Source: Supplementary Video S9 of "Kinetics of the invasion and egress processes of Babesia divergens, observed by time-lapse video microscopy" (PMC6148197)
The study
The authors use time-lapse confocal fluorescence and bright-field microscopy to follow the asexual cycle of the apicomplexan parasite Babesia divergens (Bd Rouen 1986 strain) in asynchronous cultures in human A+ erythrocytes, filming parasites and host cells at the different stages found in culture.

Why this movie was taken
It follows one infected erythrocyte at the stage called double paired pyriform (two pairs of attached, pear-shaped sister parasites in one cell), with neighbouring erythrocytes in the field. Green is MitoTracker Green, which accumulates in active mitochondria and marks the parasites. Red is PKH26, a lipid dye labelling the erythrocyte plasma membrane. Grey is bright field. It is a single merged panel: live cells in suspension, 63x oil objective, 37 °C, 5% CO2, no drug treatment. One frame was taken every 1 s, and the printed clock runs from 0 to 71 s. No scale bar; uninfected erythrocytes average about 8 µm across.

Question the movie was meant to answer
What do the parasites and the membrane and shape of their host erythrocyte do over this period, when and where?

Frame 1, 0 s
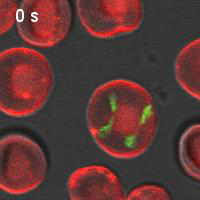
Babesia divergens lives and divides inside human erythrocytes, which have no nucleus or mitochondria, so the MitoTracker Green signal here reports polarised mitochondria belonging to the parasites. In the double paired pyriform stage, two rounds of binary division have left four pear-shaped sisters as two attached pairs. They feed on host haemoglobin and, from other work, lie almost directly in the host cytosol because the vacuole membrane is lost soon after invasion. Their cage is the erythrocyte's lipid bilayer, marked by PKH26, over an elastic spectrin skeleton. Egress requires breaching both, so the movie asks whether parasites and host membrane stay quiet or change together over about a minute.

At the start the host is intact. PKH26 traces a closed, smooth, slightly oval outline, and the central patch probably reflects the dimple membrane, as in uninfected neighbours, suggesting a partly preserved biconcave form. Four separate mitochondrial signals fit four live parasites. Two elongated ones converge at their inner ends, as attached sisters would; the other two, one compact and probably seen end-on, are presumably the second pair, though their junction is not visible. One parasite's outer end lies beside a focal PKH26 thickening at the host edge, which could be a membrane fold, local contact or a pre-existing lipid patch.

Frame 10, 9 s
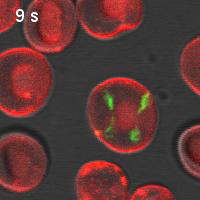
The infected cell turns slightly in suspension, and its contents turn with it. All four parasites and the PKH26-rich patch on the host edge shift the same way around the cell centre by roughly ten to twenty degrees, so most of the apparent parasite movement is probably passive. Uninfected neighbours drift and change their bright patches too, as free-floating cells do.

The parasite farthest from that patch changes a little more than this shared turn: its outer end now meets the host membrane. This could be active gliding or flexing, or a small tilt of the cell. The first pair keep their inner ends converging while the angle between them opens, consistent with attached sisters pivoting at their junction. The compact fourth signal lengthens briefly and rounds again, which favours a tilting, end-on view.

PKH26 remains continuous and the outline only slightly rounder. Membrane contact alone has not breached the host, and there is no sign of egress.

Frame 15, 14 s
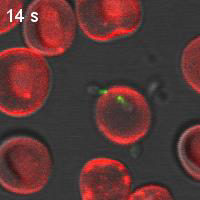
The parasites are leaving the host, and the erythrocyte changes shape first. Between 10 and 12 s the central dimple signal fades and the outline shrinks slightly and turns lopsided, while one parasite's mitochondrion drops out of view, probably out of focus. Between 12 and 13 s the host snaps into a circle about a fifth narrower. That is roughly what a disc makes when the same membrane area becomes a sphere, so it need not have lost membrane. A sphere holds more volume, so water probably entered through a permeabilised membrane. In other work on this species, permeabilised hosts also narrow and round up, even when parasite motility is blocked, and their cytoskeleton is not fractured as in malaria (PMC12872469).

Exit is nearly simultaneous and at separate sites. The parasite touching the membrane is outside by 13 s, making that contact look like a pre-exit position. Two others cross at 13 s; by 14 s one is out and one trails its mitochondrion through the edge. The fourth still overlies the host. PKH26 stays almost continuous, so the openings are small or reseal quickly.

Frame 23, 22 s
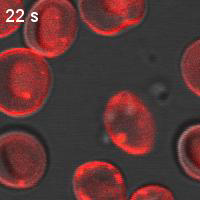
The host erythrocyte empties and loses its swollen roundness, while one of the four parasites stays with it. Its bright-field edge, still strong at 13 s, fades almost to background by 17–18 s although PKH26 still outlines it and neighbouring cells keep their contrast. That is what haemoglobin loss from a leaky ghost would produce. The cell is nearly circular at 15 s, uneven by 17–18 s and a tilted oval from 19 s, as a membrane that no longer holds tension would become, though tilting adds to the change. From 19 s a PKH26 patch at one edge enlarges inward, perhaps a membrane fold.

The fourth parasite's mitochondrion remains bright over the ghost at 15–17 s, and a pale body occupies the same place from 18 s, so it has probably not left. The parasite that trailed its mitochondrion stays at the host edge until about 20 s, suggesting lingering attachment. Another sits at the adjacent side, near the patch, and the first to leave drifts nearby. At 22 s two pale bodies overlie the ghost, whether on or in it is unclear. MitoTracker has vanished, more likely through defocus than depolarisation, since it was bright at 18 s.

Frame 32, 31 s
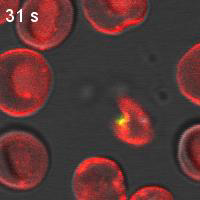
The ghost is still being deformed, now sharply and at the site of a parasite that has probably come back to it from outside. The earlier membrane patch shrinks as the parasite beside it leaves view, and both are nearly gone by 26 s, so the patch was probably a contact-induced fold that relaxed. At 26 s three pale bodies, probably parasites out of focus, lie around the ghost's far end and move at roughly 1–2 µm per second while nearby debris stays put, suggesting active gliding rather than flow. A fourth body stays over the ghost's flank from 25 to 31 s, as expected of a parasite held in or on the ghost.

By 28–29 s one body reaches the ghost's rim, and at 30 s a bright MitoTracker signal appears beside that place, showing a polarised mitochondrion. Within one second the ghost buckles into a smaller crescent with that parasite in its notch, while the flank body is still visible. With all four thus accounted for, the notch-maker is probably pressing in from outside rather than being the last one pulling out, though brief defocus leaves its identity uncertain. A slack, leaky cell would fold easily under local force. Part of the shrinkage may be tilting.

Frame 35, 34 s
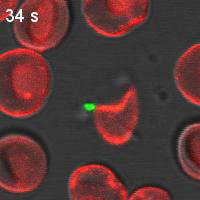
The parasite now pulls outward on the ghost instead of pressing into it. Its mitochondrion leaves the notch, moving about 2.5 µm by 32 s and then roughly 1 µm per second, and by 34 s hardly overlaps PKH26. The ghost shifts about 2 µm the same way while neighbours barely move, and its edge is drawn into a corner at the parasite. From there a straight PKH26 line runs to the bend, as expected of slack membrane pulled taut, perhaps as a fold seen edge-on. The parasite is therefore probably still adhering and moving by its own actin–myosin gliding motor, which drives merozoite motility in the related B. bovis (PMC3323635).

It is probably not the parasite left behind at egress, because a second body still overlies the ghost: it moves from the flank to the rear edge at 32 s and by 34 s seems to project slightly past it. The ghost looks larger again, so its shrinkage at 31 s was partly temporary crumpling or tilt. One pale body moves up beside the labelled parasite by 33 s, and another stays near the opposite horn; whether either pulls is unclear.

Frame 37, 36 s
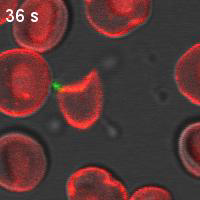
The last parasite probably leaves the ghost at its rear while another drags the ghost to a neighbouring uninfected erythrocyte. At 35 s the body that had overlain the ghost's rear edge lies just outside it, pear-like on a thin stalk that points back to the membrane, and it keeps pace with the ghost. It may be tethered by residual membrane or its own tapered end, though PKH26 does not show there. With the labelled parasite and two other pale bodies, all four sisters now appear to be outside.

The towing parasite's mitochondrion hardly advances until 35 s while the ghost catches up about 1 µm, then both surge 4–5 µm together by 36 s. PKH26 stays drawn to the same corner, so the attachment holds under load without visible tearing. Debris and the neighbour stay put, favouring the parasite's gliding motor over flow; a slip followed by renewed grip could explain the uneven speed. The parasite now meets the neighbour's edge, but that cell shows no indentation, so this is contact at most. The body once beside the leader moves away independently, so it probably does not pull. MitoTracker dims, probably because the parasite turned or left focus.

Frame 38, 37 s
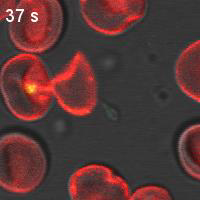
The parasite now pushes into the neighbouring uninfected erythrocyte, and that cell buckles around it. Within one second its mitochondrion advances about 3 µm, from the neighbour's edge to well inside its outline. The neighbour narrows into a tilted oval, with a wedge of PKH26-labelled membrane converging on the parasite. The contact of a second ago has probably become an invasion attempt; in related parasites, gliding force applied through adhesins wraps host membrane around the invader before entry. Overlap of MitoTracker and PKH26 fits membrane folded around or over the parasite, but pressing into the dimple from above or below would look similar, so entry is not yet shown.

The old ghost stays linked by a PKH26 strand about 3 µm long. It may be a tether drawn from the ghost, though the neighbour's infolded membrane could contribute. The ghost swings along, its corner stopping at the neighbour's edge.

The trailing body now shows a pear shape and faint MitoTracker signal, confirming a parasite; its thin stalk was probably its own tapered end, though it still follows the ghost.

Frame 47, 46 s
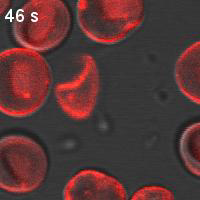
The parasite crosses the neighbouring erythrocyte and passes out of sight, its link to the old ghost ends, and the neighbour recovers its shape. At 38 s the parasite has advanced another 1.5–2 µm while the ghost's corner stays put, so the PKH26 strand behind it stretches to about 5 µm, which fits a drawn-out tether or a furrow in the neighbour's membrane. At 39 s its mitochondrion lies near the neighbour's far side, at the limit of the field, with the strand still visible behind. By 40 s strand and MitoTracker are both gone, and a gap about 1 µm wide separates the cells.

The neighbour is round again, with a broad dimple, as an intact spectrin skeleton would allow. The parasite covered most of its width in about 3 s, whereas in other work this species takes about 11 s from contact to complete entry (PMC12872469), so sliding over or under the cell is more likely than invasion. The PKH26 spot beside the dimple was there before contact and is no trace of entry. A parasite hidden at the cell's out-of-field margin cannot be excluded.

The unloaded ghost keeps its fold and becomes more crescent-shaped, as slack membrane could. The trailing parasite's mitochondrion brightens at 38–40 s, confirming it remains energised; its tapered end still points to the ghost, suggesting continued adhesion.

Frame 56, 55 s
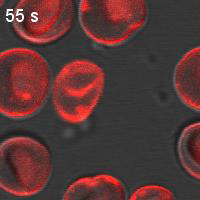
The emptied host ghost opens from a crescent into a closed oval, while two probable parasites settle beside its far end. The crescent persists until about 50 s. Then faint PKH26 appears across its hollow side, becomes a looping rim by 52 s and closes by 54 s, leaving the old crease inside the outline. Because the rim emerges as out-of-focus haze, the ghost probably rolled and brought hidden membrane into the focal plane, perhaps with some real unfolding. The earlier crescent therefore probably showed only part of the ghost. By 55 s the crease no longer reaches one edge, so it may be relaxing, but slowly, as a leaky cell without internal pressure might.

The trailing parasite closes against the ghost, and a second pale body wanders nearer. A PKH26 patch grows there from 52 s, possibly another contact-induced fold, although rolling could expose it. A third pale body sits near another erythrocyte; the fourth parasite has not returned to view.

The previously buckled neighbour stays round and shows no MitoTracker signal or resolved parasite, so nothing supports invasion there.

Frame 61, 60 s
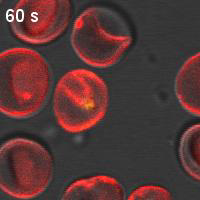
A free parasite crosses from one erythrocyte to the ghost and deforms the ghost, possibly both. The pale body beside the upper erythrocyte shows bright MitoTracker at that cell's edge at 58 s, confirming a parasite with a polarised mitochondrion. Its signal then lies about 4.5 µm away at the ghost's hollow side by 59 s and another 3 µm inward by 60 s, about as fast as the towing surge at 36 s. In that first second the upper erythrocyte lurches about 2.5 µm the same way and becomes cup-like, with a concave PKH26 band. The parasite was probably adhering and towed it before letting go, though tilt contributes to the shape.

The ghost's near rim drops out of focus at 59 s. By 60 s the ghost is rounder and displaced about 1 µm, with membrane folds converging on the parasite. PKH26 and MitoTracker overlap there, which suggests gripping or indentation, but the parasite could lie above, below or inside.

Two pale bodies remain outside, yet the patch near them fades, weakening the contact-fold explanation.

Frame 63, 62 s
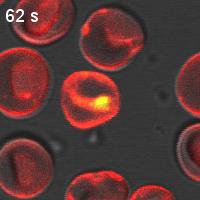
The parasite settles onto the old ghost and carries its membrane along, but does not visibly enter it. Between 60 and 61 s its mitochondrion moves about 2 µm while the ghost shifts about 1.5 µm the same way, so most of the advance is shared; by 62 s both have nearly stopped. The two converging folds become one thick PKH26 band running from the rim to the parasite, as a slack membrane would if gripped and drawn into a crease or pocket. MitoTracker brightens and tapers along this band, then becomes compact, showing a polarised mitochondrion coming into focus and probably a turn of the parasite. Rolling of the ghost could also reshape the band.

One pale body beneath the ghost travels with it, supporting continued adhesion; the other departs toward a neighbouring erythrocyte. The upper erythrocyte also drifts the same way, so towing is not the only possible cause. Its concave band softens by 62 s and it looks rounder, consistent with elastic recovery after release, or with tilting.

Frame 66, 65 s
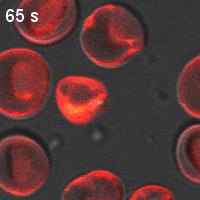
The ghost's slack membrane folds down around the parasite, which then probably slides along the fold toward the ghost's far side. From 62 to 64 s the parasite's mitochondrion moves only about 0.5 µm, while the near rim draws inward to meet it. By 64 s the parasite occupies a gap in the PKH26 outline, with part of its MitoTracker free of overlap. That fits a body wedged at the rim, pressing in or leaving, though a rolling ghost would also bring the rim to it.

By 65 s the ghost is about 1 µm narrower and shorter, the gap has closed, and its crease has merged with the adjacent rim. The compact signal at the rim is nearly gone, and the main MitoTracker signal is a dimmer patch about 3 µm deeper along the fold, far more than the ghost itself shifted. A pale body still lies at the rim, and the deeper signal was faintly present from 63 s, so an elongated parasite may be sliding along the fold with one end still at the rim; defocus or a second parasite is also possible. Entry remains unproven.

The pale body beneath does not follow the ghost's shift, weakening the case for adhesion. The upper erythrocyte's folds now converge on a sharper indentation, so its earlier apparent recovery was probably tilt.

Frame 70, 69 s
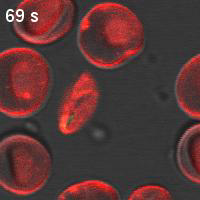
The ghost folds into a narrow spindle around the parasite, which now lies at the end opposite the rim where it was wedged. From 65 to 67 s the ghost's crease sharpens into a V whose apex points to the parasite. By 68 s the ghost is elongated, and by 69 s it is about 8 by 4 µm. It probably collapsed along this crease while rolling edge-on, as slack, emptied membrane could.

The mitochondrion moves a further 2 µm or so toward the spindle's end, partly carried with the ghost. MitoTracker sharpens at 67–68 s, so its earlier diffuseness was largely defocus, then thins to a streak along the spindle with PKH26 on both sides. The parasite may lie in a membrane pocket or inside the ghost, but one wrapped in a fold would look the same.

The upper erythrocyte's folds separate and its round dimple signal returns, leaving the shallow notch it already had before the parasite left it. That favours elastic recovery of an intact skeleton, though tilt still contributes. Two pale bodies remain outside; one moves off irregularly while the other stays, suggesting active movement rather than flow.

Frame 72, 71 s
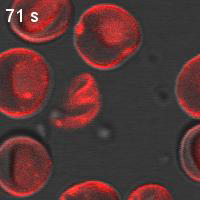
The parasite slips out of the ghost's fold, most likely, and the ghost springs open without regaining a disc shape. By 70 s the spindle splits into a folded body and a curved arm. A pale body appears at the arm's tip, about 1.5–2 µm from where the MitoTracker streak lay, and by 71 s it lies outside the membrane. It is probably the same parasite, defocused, since MitoTracker is no longer visible and the other two free bodies are still seen elsewhere. The earlier membrane pocket was therefore more likely a fold than successful entry.

A focal PKH26 spot at the arm's tip hardly moves, suggesting residual adhesion or gathered membrane. Hazy PKH26 on the opposite side sharpens into another fold by 71 s, so rolling contributes to the opening. The persistent creases fit slack membrane that no longer encloses a pressurised cytosol, while the upper erythrocyte is round again with its dimple, as an intact cell allows. The movie ends with three parasites in view outside the ghost, the fourth having passed out of sight earlier, and with no invasion demonstrated.

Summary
*Babesia divergens* multiplies inside erythrocytes, whose bilayer and spectrin skeleton it must pass to spread. From 0 to 9 s, an intact host held four parasites with polarised mitochondria and mostly turned passively. Between 10 and 13 s the host lost its dimple, narrowed and rounded up, probably as its membrane was permeabilised. Three parasites crossed its membrane at separate sites by 13–14 s. By 17–18 s the host had lost nearly all its bright-field contrast while keeping PKH26, as a ghost emptied of haemoglobin would. The fourth parasite probably stayed in or on the ghost until it emerged at its rear at about 35 s. Meanwhile another buckled the ghost at 31 s, towed it from 32 to 36 s, buckled an uninfected neighbour at 37 s and crossed to that cell's far side, at the field's edge, by 39 s. The neighbour was round again by 40 s. From 59 s a parasite arriving from the upper erythrocyte worked its way across the ghost, which folded into a spindle by 69 s; the parasite probably slipped out by 71 s. Gliding probably drove these movements; ghost rolling contributed to its shape changes.

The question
The movie answers partly. It shows clearly that the host rounds up at 12–13 s, that parasites begin leaving almost together at 13–14 s from separate sites, and that the host then becomes an optically empty, foldable remnant with largely continuous PKH26. It also shows parasites deforming the ghost (31, 60–69 s) and a neighbour (37–39 s). It does not show how the membrane opened, whether the fourth parasite was inside or merely on the ghost, or which parasite is which after defocus. Nor does it demonstrate invasion: no parasite is resolved in the recovered neighbour, and the ghost's apparent pocket at 69 s was probably a fold.

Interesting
First, the host rounds up about a second before or during exit, and its contrast fades only afterwards. In other work on this species, hosts round up when permeabilised even if motility is blocked, but parasites then cannot escape (PMC12872469). So lysis may open the cell and gliding carry the parasite through. I am fairly sure of the order, less of the cause. Filming dextran entry and haemoglobin loss in three dimensions would test it here.

Second, egress is uneven: three parasites leave together and one seems delayed some 20 s, while a sister returns and tows the ghost several micrometres. The laggard may lack an exit site or be trapped by collapsed membrane, and adhesins may not distinguish ghosts from fresh erythrocytes. Towing is likely; the identities are uncertain. Single-parasite tracking, actin inhibitors and offering free parasites prepared ghosts would separate these.

Third, a neighbour buckled at 37 s and was round by 40 s. Sliding over it is more likely than invasion: the parasite crossed in about 3 s, against about 11 s reported from contact to complete entry (PMC12872469), and the PKH26 spot beside the dimple was present from the start. In the same study's Video S2, an invaded cell stays buckled longer and keeps a MitoTracker-bright parasite. A wider field, volumetric imaging and longer follow-up would decide.

